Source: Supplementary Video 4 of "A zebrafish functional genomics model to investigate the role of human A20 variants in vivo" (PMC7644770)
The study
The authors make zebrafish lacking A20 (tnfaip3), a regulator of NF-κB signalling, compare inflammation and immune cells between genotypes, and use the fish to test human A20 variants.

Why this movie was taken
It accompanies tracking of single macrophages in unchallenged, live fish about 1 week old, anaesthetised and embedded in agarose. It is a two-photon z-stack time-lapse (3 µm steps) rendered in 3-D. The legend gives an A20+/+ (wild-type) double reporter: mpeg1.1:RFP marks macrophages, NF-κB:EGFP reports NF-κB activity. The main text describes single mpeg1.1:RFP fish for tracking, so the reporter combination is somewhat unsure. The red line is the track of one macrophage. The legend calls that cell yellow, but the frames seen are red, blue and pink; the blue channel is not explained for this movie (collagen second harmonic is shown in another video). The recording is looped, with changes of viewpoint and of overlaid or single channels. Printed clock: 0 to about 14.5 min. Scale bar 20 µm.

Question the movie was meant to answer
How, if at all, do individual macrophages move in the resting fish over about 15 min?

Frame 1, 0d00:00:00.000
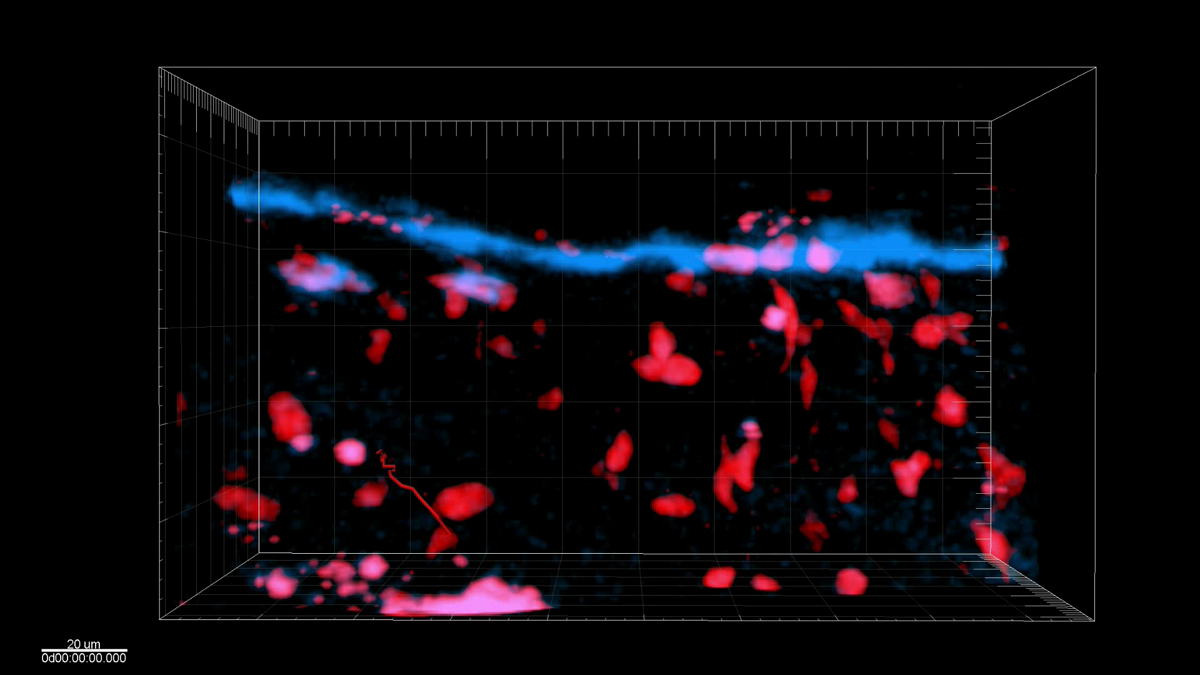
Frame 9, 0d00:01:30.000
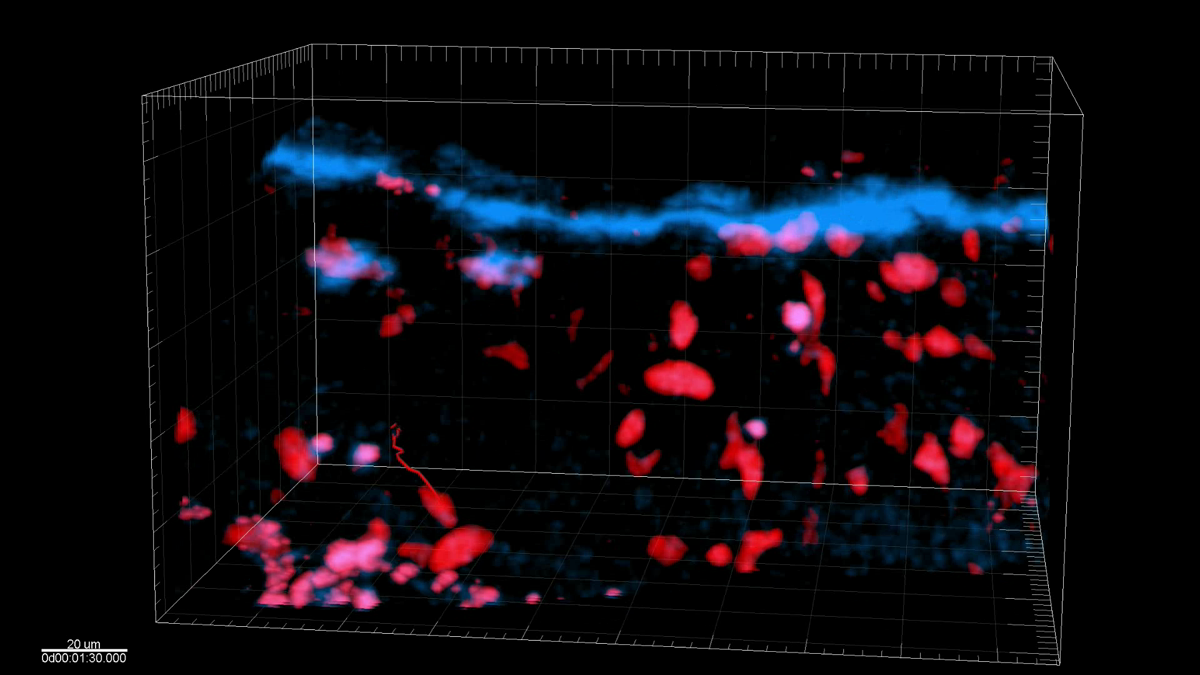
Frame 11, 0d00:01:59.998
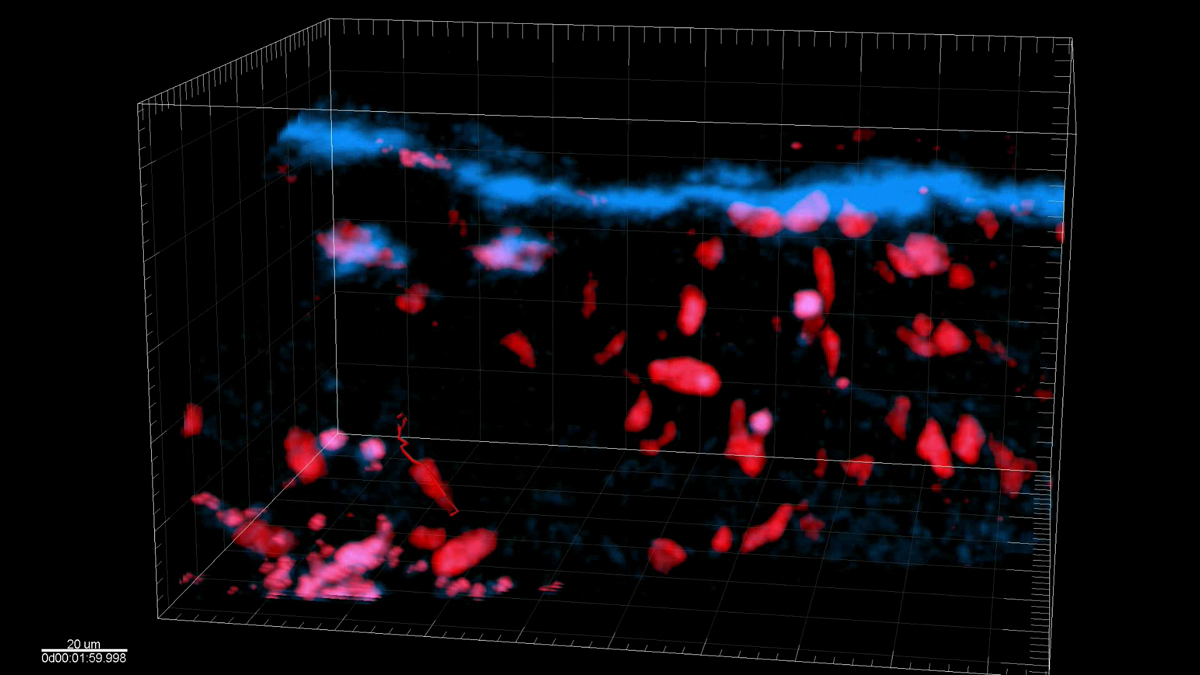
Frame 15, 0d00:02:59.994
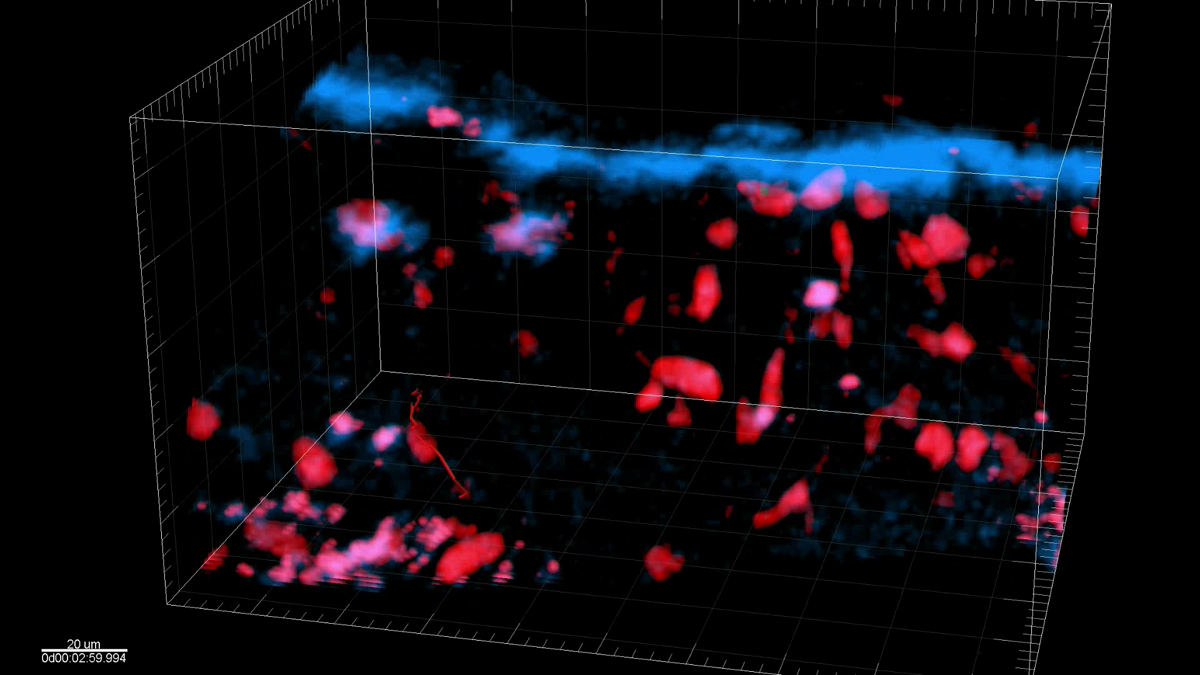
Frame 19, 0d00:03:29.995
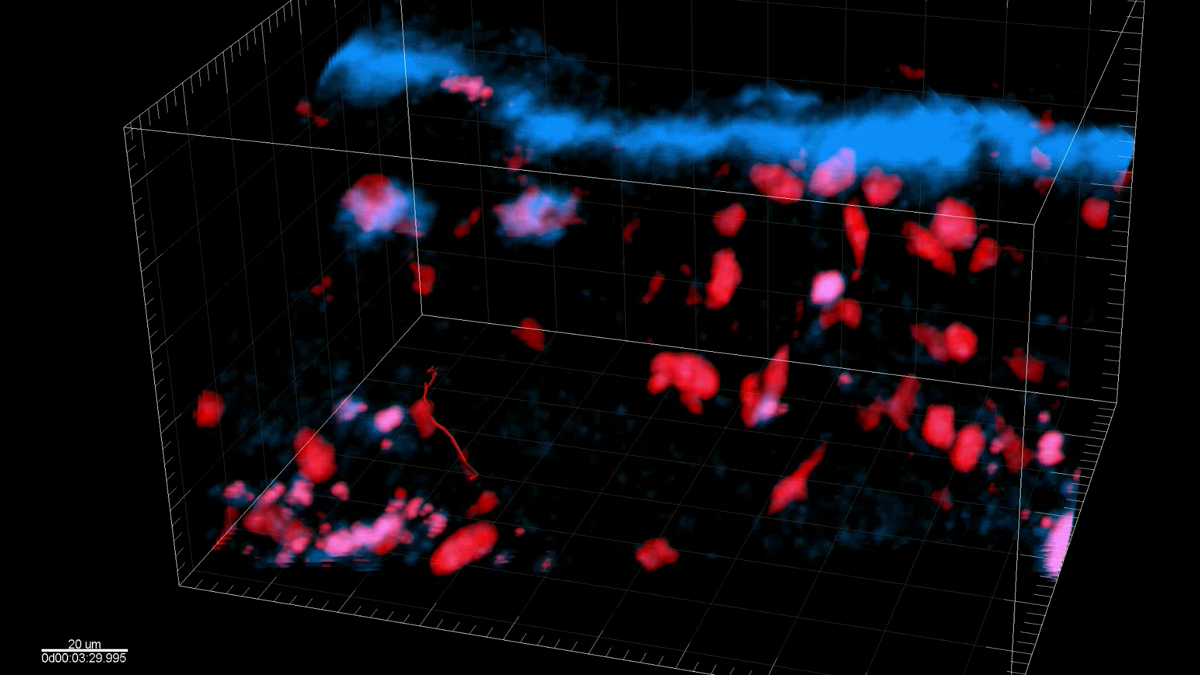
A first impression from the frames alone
A large macrophage turns its long axis by roughly half a right angle while keeping its oval shape. Seen: at time zero the oval lies nearly parallel to the collagen-like sheet, in both the front view (frame 1) and the tilted view (frame 112). Its axis steepens gradually through the surface sequence (clearly by frames 197-221). By 14.5 min it stands steeply oblique in a viewpoint whose bounding box nearly matches frame 1. The notes called this cell stable and missed the turn. The sheet and the three cells on it do not turn by a comparable angle. Inference: this is a third behaviour beside crawling and probing, a whole-body reorientation. The cell could be repolarising, pivoting on one adhesion, or being pushed by the touching cells that form the 'arch'. A general stretch of the tissue would turn it somewhat, but probably not this far.

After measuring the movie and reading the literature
One oval macrophage turns in drifting tissue
In one resting zebrafish larva, one oval macrophage swings its long axis by about 50 degrees in 14 minutes while staying oval, further than any line between the neighbouring landmarks turns as the tissue drifts, though whether the cell turns itself or is twisted by very local tissue movement cannot be told.

The cause of this turn is untested: the movie has no membrane or polarity marker, no raw stacks, and no landmark closer than about 19 um to the cell. What follows is 1 cell in 1 fish.

That cell does turn. The movie shows the same 14.5 minutes twice from moving viewpoints, so I compared frames with matching cameras: 1 with 276 (about 0.3 degrees apart) and 112 with 103 (about 3). In both, the long axis swings about 52 degrees clockwise. Recovering the cameras from the drawn box and fitting one elongated body to both views gives a 3-D turn of 52 degrees, 43-51 in other pairings, error 3-7. Half-lengths stay at 8-9 by 4-5 um in 9 of 9 fits. The swing is steady, 3-4 degrees per minute. The outline bends and later shows a waist, so this is reorientation of the shape and not proof of a rigid spin.

The tissue drifts strongly and unevenly, and the cell is carried 18 um, so it is not pivoting on the spot. Its turn is larger than anything the landmarks do: 0 of 55 lines between 11 landmarks turn more than 30 degrees (maximum 26, median 10), and a fit to their movements predicts 6 degrees. Rotation of the fish, or of tissue at the landmark scale, is excluded.

Several measurements go against a cell-driven turn. 2 of 55 landmark pairs moved relative to each other more strongly than the two ends of this cell need to, although those lines turned only 10-20 degrees. The cell lies where upper and lower tissue part. Drift continues in the second half: it falls for this cell and a lower oval, but not for two other bodies. And 4 of 6 elongated bodies turn at least 37 degrees in the front view, in both senses; one of these turns only 28 degrees in 3-D, one rounds up and one is squat. The turn is therefore not a special third behaviour. Pushing by neighbours is less likely, since the turn starts before the 'arch' forms and continues after the abutting cell separates.

The source paper tracks centroids only: Fig 3, the legends and the supplementary pages checked show no orientation data. Rapid shape change and undirected migration of resting zebrafish macrophages are known (PMC8115330). The best reading is ordinary reorientation on top of drift (about 55%), with very local shear the main rival (about 28%).

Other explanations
(a) Passive turning by shear finer than the landmark spacing, about 28%. For: strong uneven drift; the cell lies at the boundary between upper and lower groups (distance to the cell above 19 to 39 um); relative movement in 2 of 55 landmark pairs exceeds what the cell's ends need; other bodies turn, in both senses. Against: 0 of 55 lines turn more than 26 deg; affine prediction 6 deg. Untested below about 19 um.
(b) Pushing by touching cells, about 10%. For: small bodies touch it from about 3 min and a round cell abuts it at about 8-13 min. Against: the turn begins by 2-3 min and continues in frames 91-95 after that cell separates. Forces were not measured.
(c) Two touching cells, about 5%. For: waist from about 7.5 min. Against: one body fits both views at 9 of 9 times, rms 1.2-2.0 px. A tight doublet is not excluded.
(d) Camera or rendering effect, under 2%. A fixed axis near the line of sight mimics loop 2 alone (4.1 deg rms), but both matched view pairs exclude it.
(e) Whole-fish rotation, under 1%: 0 of 55 landmark lines follow the turn.

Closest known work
Nearest: PMC8115330 (opened): zebrafish embryo mpeg1 macrophages switch between round, amoeboid, star-like and elongated shapes within 5-30 min and migrate without fixed direction when unwounded. Same: resting mpeg1+ cells, similar time scale. Differs: younger embryos, AGM region, shape classes. Left as new: only a measured steady axis turn of an oval of constant size, in 1 cell.
PMC9225946 (opened): zebrafish neutrophils turn in a slow search phase before a run. Differs: neutrophils, wound, path angle and not body axis.
PMC7237208 (opened): compact amoeboid mpeg1+ metaphocytes in skin are highly motile. Differs: 22 dpf; orientation not measured in the passages read; identity of this oval is unknown.
These were read by passage, not whole. Searches for macrophage or leukocyte rotation gave nothing nearer.

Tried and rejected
Stereo at 2-4 min: the loops share nearly one viewpoint. First-loop angles from about 8 to 13 min: the watershed merged the oval with the abutting cell. First-loop track of the lower-left oval failed; a frame-103 label was used. 3-D axis of the cell above at 14.5 min: wrong label, 6.8 px rms. Automatic tracks of the cell above and the pink body failed in the half-by-half test, so their start and end positions come from matched views only. A single-loop fixed-axis fit could not tell a turn from camera motion. My first claim that the shared movement roughly halved after 7 min was narrowed: it holds for the lower oval and partly for this cell, but not for 2 other bodies. The first stereo script gave no output.

